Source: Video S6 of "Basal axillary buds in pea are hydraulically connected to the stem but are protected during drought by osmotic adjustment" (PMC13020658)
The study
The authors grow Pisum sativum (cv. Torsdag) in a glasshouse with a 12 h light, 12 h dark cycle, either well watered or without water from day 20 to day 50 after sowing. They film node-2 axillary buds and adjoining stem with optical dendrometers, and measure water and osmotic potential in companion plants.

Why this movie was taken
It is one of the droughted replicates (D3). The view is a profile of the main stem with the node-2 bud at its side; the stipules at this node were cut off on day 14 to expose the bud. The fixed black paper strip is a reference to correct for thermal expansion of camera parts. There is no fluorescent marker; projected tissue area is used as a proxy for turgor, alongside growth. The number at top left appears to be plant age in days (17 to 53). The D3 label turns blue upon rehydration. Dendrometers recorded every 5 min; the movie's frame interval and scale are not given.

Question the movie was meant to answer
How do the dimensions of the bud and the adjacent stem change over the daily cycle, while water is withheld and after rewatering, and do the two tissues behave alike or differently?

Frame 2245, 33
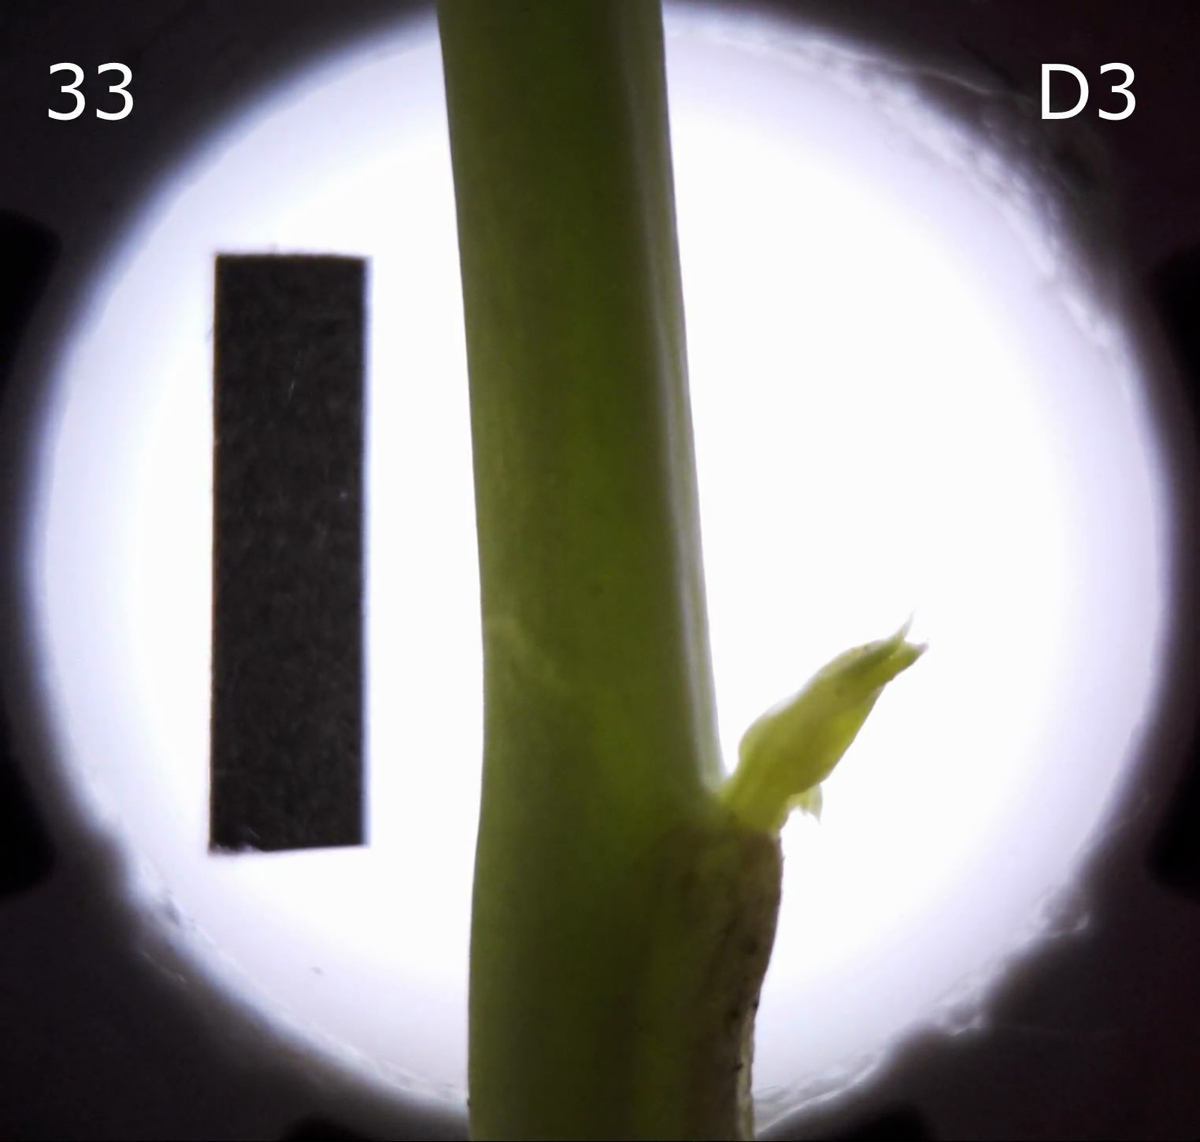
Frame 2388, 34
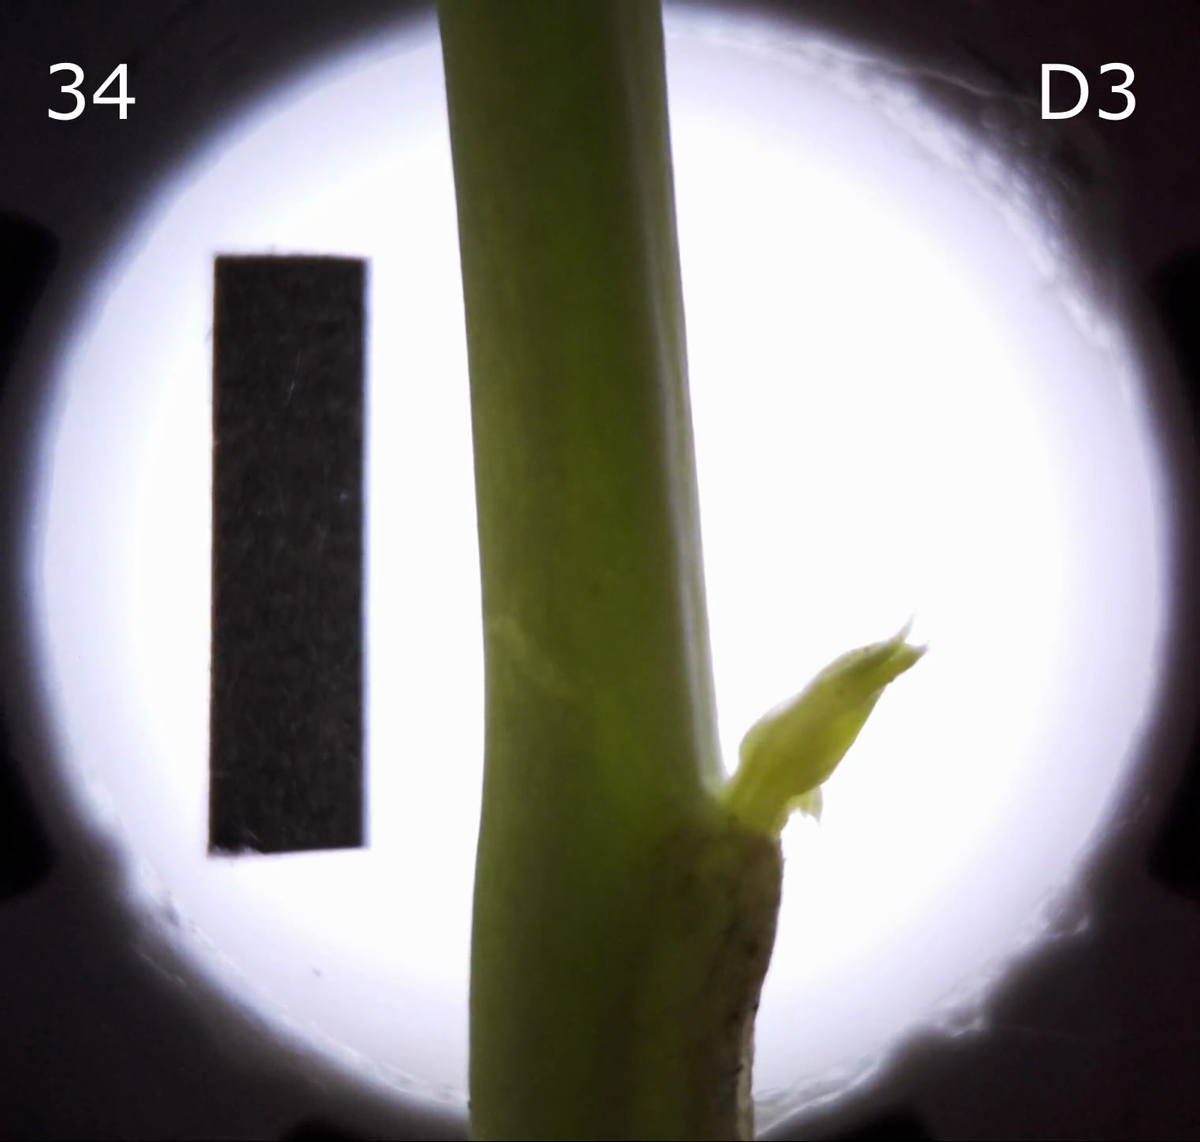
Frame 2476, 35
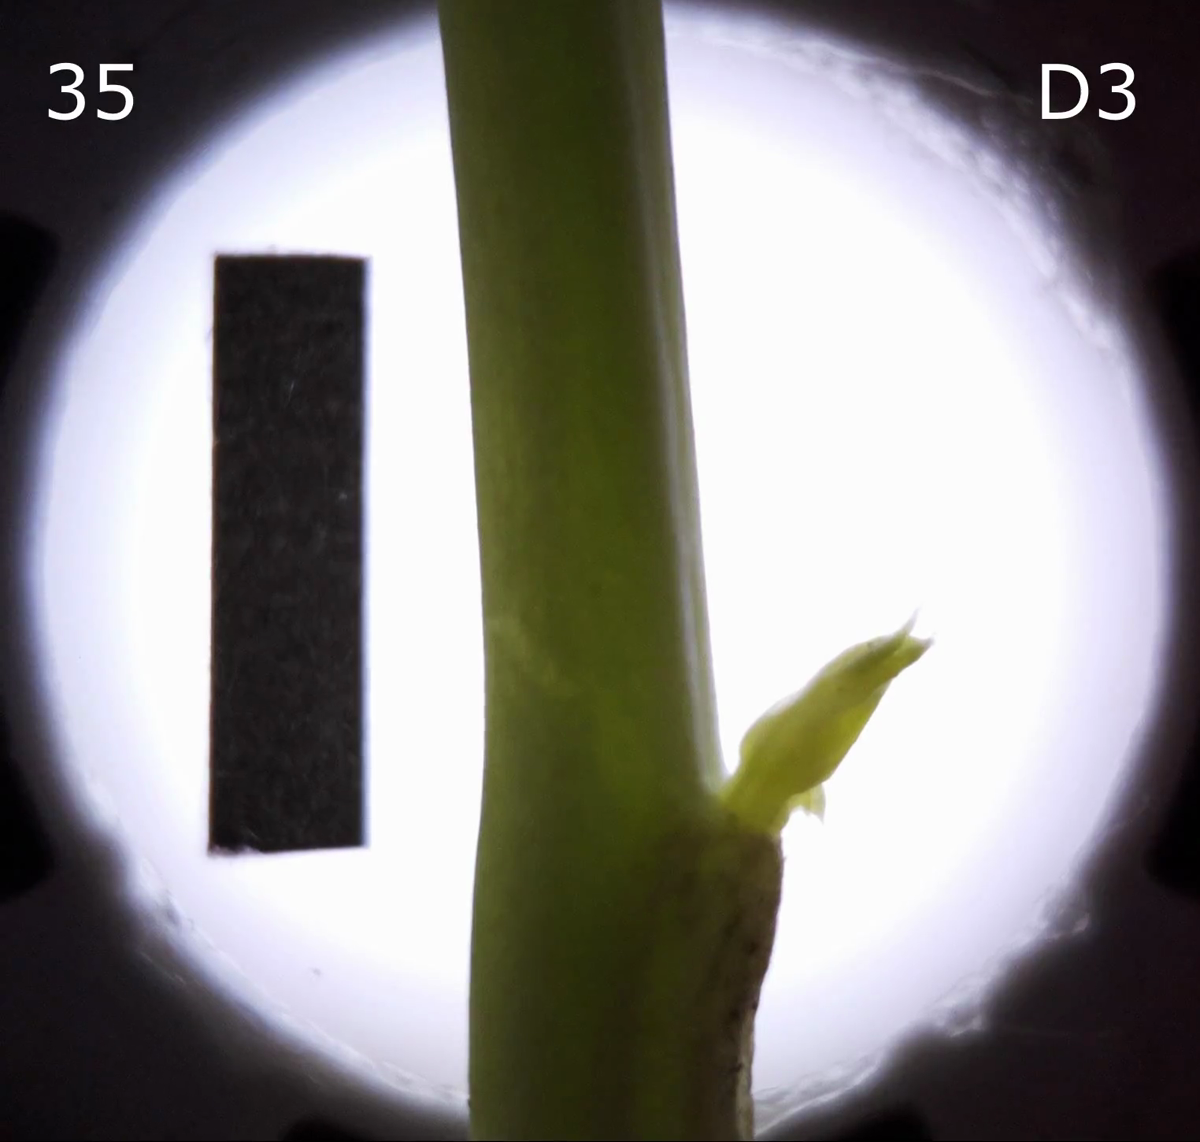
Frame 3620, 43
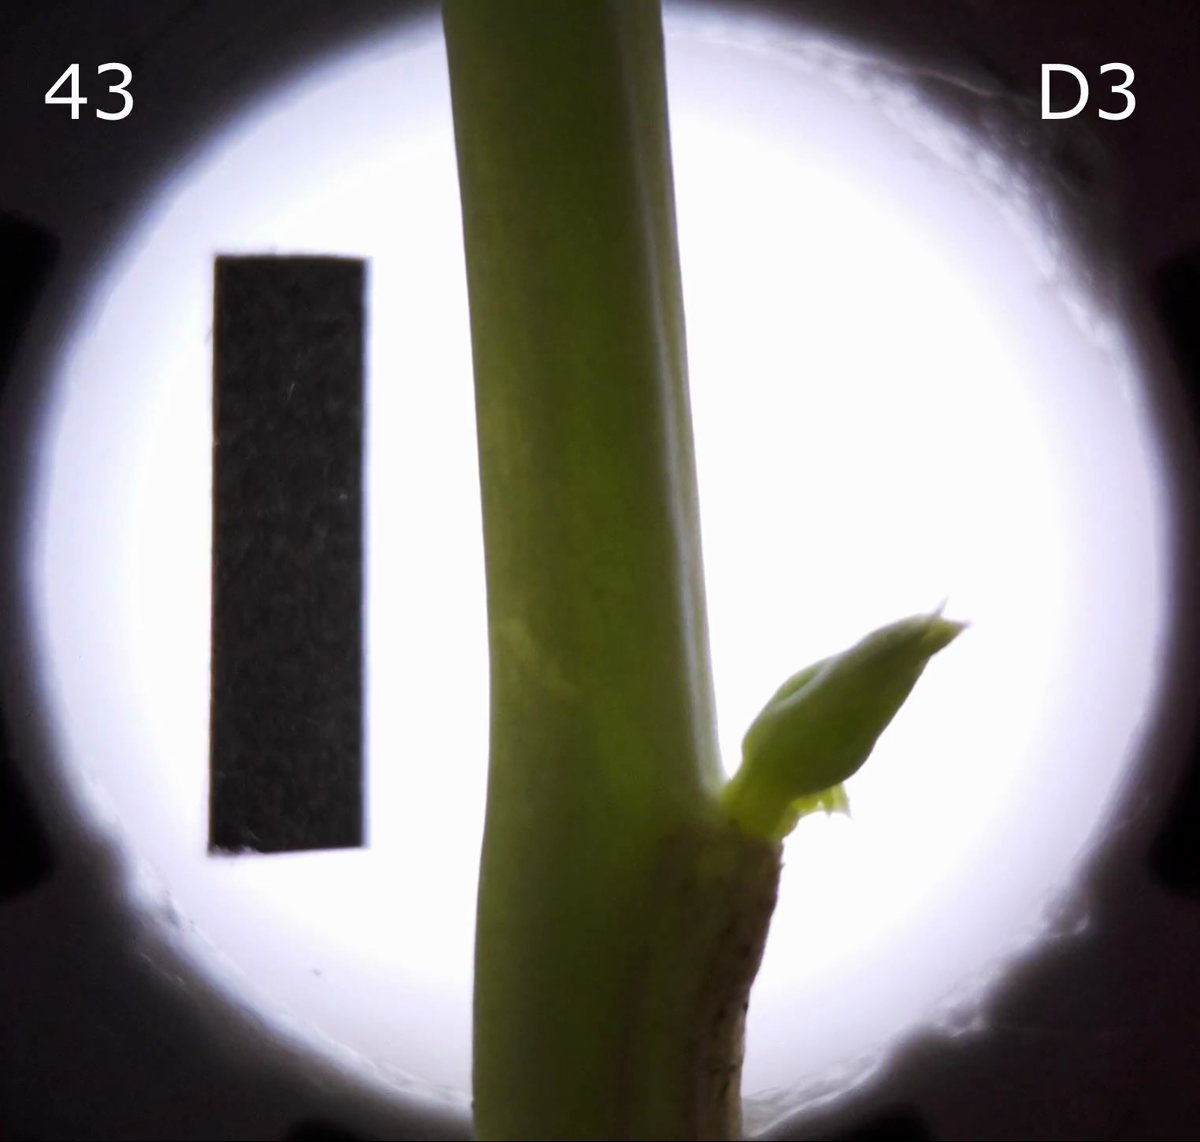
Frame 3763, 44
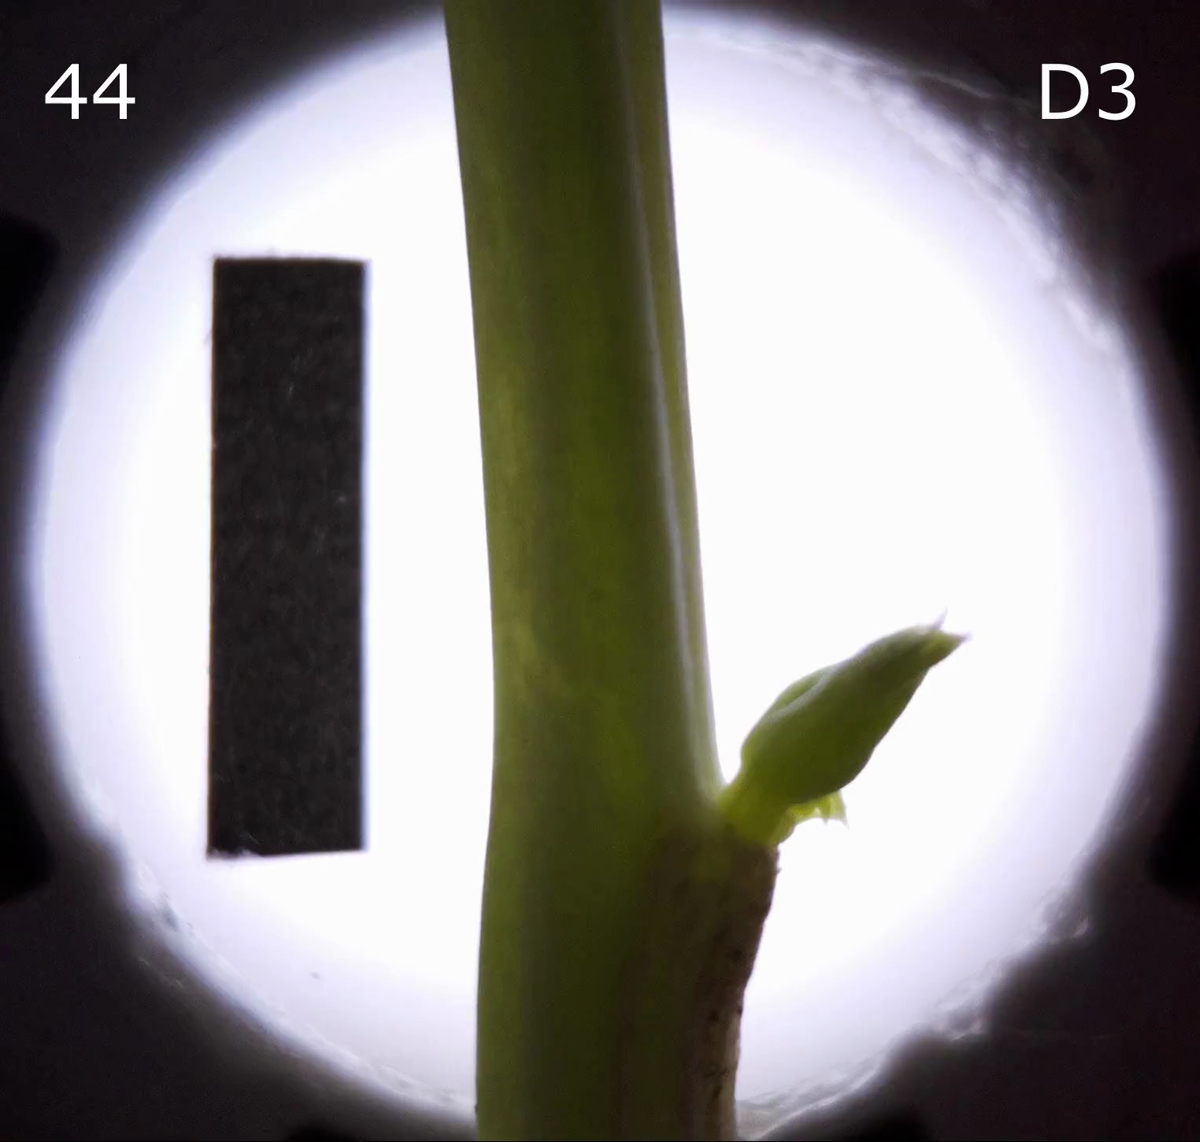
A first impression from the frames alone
A bud arrested since about day 18 enlarges strongly two weeks into drought, while the stem only holds or slowly loses width. Seen: from about day 34-35 to day 40 the bud becomes about a fifth longer and much fatter without water being supplied. It then stops before the stem's main decline. The kymograph shows its section widening in daily steps and never returning to its earlier size. Known: growth needs turgor above a wall-yield threshold, so mild drought would be expected to keep a bud arrested. Inference: the signal holding the bud back weakened, through a slowing apex, more sugar or accumulated solutes, before xylem tension became limiting. According to the notes, well-watered companions also grew at various ages, so drought may not be the trigger.

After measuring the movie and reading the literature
Drought-stressed pea bud swells while its stem shrinks
Small side buds on four of four unwatered pea plants measured grew in outline while the stem beside them was starting to shrink, but the paper already plots and describes this, and a watered plant's resting bud made an equally large burst a few days later.

The cause of this growth burst cannot be tested in these movies: there is no apex, sugar, hormone, cell-length or light record. What can be tested is whether it happened, and whether drought is needed.

It happened. The D3 bud's outline holds steady from day 18 to 33, then gains 48% in area, 21% in length and 23% in width by day 40, and loses about 5% before rewatering. Six threshold settings agree, and the leaf stump used as a landmark moves by less than a pixel. The stem is widest on day 32, narrows by under 2% to day 40 and nearly 8% by day 49. The bud turns from pale yellow to dark green, which fits tissue growth better than leaves spreading, though cell length and dry mass are unknown. My gain is larger than the paper's 36%.

It repeats in 3 of 3 other droughted movies opened: D4 and D5 grow from day 34 and D2 from day 37, each beside a narrowing stem. It is not peculiar to drought. Watered W5, inactive until day 38, gains 61% by day 47 while its stem thickens. W4 burst earlier and was then clipped by the frame, so only one watered bud tests the late period. D5 also burst on days 22-24 and 28-30, before its stem stopped thickening. The first reader's refutation test is thus met for size but not for age: W5 began about five days after D3.

Why can a bud grow as the plant dries? The paper's companion plants answer the permissive half: bud osmotic potential falls faster than xylem water potential, so turgor need not be limiting. What starts and stops the burst is unmeasured. A weakening signal from the shoot, or spare sugar, is reasonable from work on decapitated and sucrose-fed pea, but bursts beside thickening stems weaken the simplest version. Four of four droughted buds grew on days 37-38, and three of four had their largest late step on day 37, which suggests a shared cue. Glasshouse light is a candidate, but evidence is mixed: D3's largest step was mostly in the light, while those of D2 and late D5 were larger in the dark.

The source paper plots this growth in Figs 1b and 2a and says in words that droughted buds grew in sporadic bursts while adjacent stems were contracting. The observation is sound but already reported. Only the trigger and the near-common timing remain open. Movie day labels run about two days ahead of the Fig. 1 axis.

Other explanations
(1) Drought-specific weakening of apical inhibition, or sugar freed by slower shoot growth (about 20%; untested, no apex or chemical data). For: 4 of 4 droughted stems measured peaked on about day 30-32, two to seven days before the late burst. Against: W5 burst as its stem thickened from 224.2 px on day 38 to 237.8 px on day 44; D5's first two bursts, and W4's, came while the stem was thickening. Stem width is also not shoot elongation. (2) Shared glasshouse conditions such as bright days (about 12%; untested). For: 3 of 4 droughted buds share their largest late step on day 37; the largest steps of D3, W5 and early D5 are larger in the light. Against: W5 is nearly flat on day 37 (+1.5%), D2 peaks on day 39, and D2's and D5's late steps are larger in the dark. (3) Leaves loosening, change of pose, or threshold artefact (about 3%). Against: length and width both rise, the bud turns dark green, the outline stays closed, and six thresholds agree. Cell length and dry mass remain unmeasured. (4) Passive refilling: very unlikely, because the area gain is kept from day to day while no water is supplied and the stem narrows.

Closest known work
Nearest: PMC13020658 (source; opened): same plants, same result, turgor explanation. Left as new here: only that 4 of 4 droughted buds grew on overlapping days, and that watered W5 burst later than they did with similar size, both visible in the authors' own data. PMC5671643 (Kebrom 2017, review; passages opened): a growing stem inhibits buds by diverting sugar, and sucrose-fed buds of intact pea grow; same idea as the reader's inference, but no drought time course in the passages read. PMC10231355 (Cao 2023; passages opened): Torsdag node-2 buds released by decapitation in association with sugar and cytokinin; not intact droughted plants. PMC5099894 (passages opened): in decapitated two-node pea, lower buds begin to grow and then become arrested; resembles burst and arrest, but the cause differs. Other search hits were not opened; none had a title or opening describing this drought result apart from the source.

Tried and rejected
Threshold artefact from greening: rejected, six thresholds agree. Drift or scale change: rejected, stump shift under 1 px and strip width steady. Bursts unique to drought: rejected by W5 and W4. End of stem thickening as a necessary trigger: rejected by W5, W4 and D5. Growth always in the light: not upheld, since D2 and D5 late steps are larger in the dark. Script attempts that failed wholly or in part (second part of) were redone. Late W4 values are clipped and were not used. The D4 and W4 bud regions were fixed, without stump registration. D3's area after rewatering is clipped by the region at the bud tip and was not used.

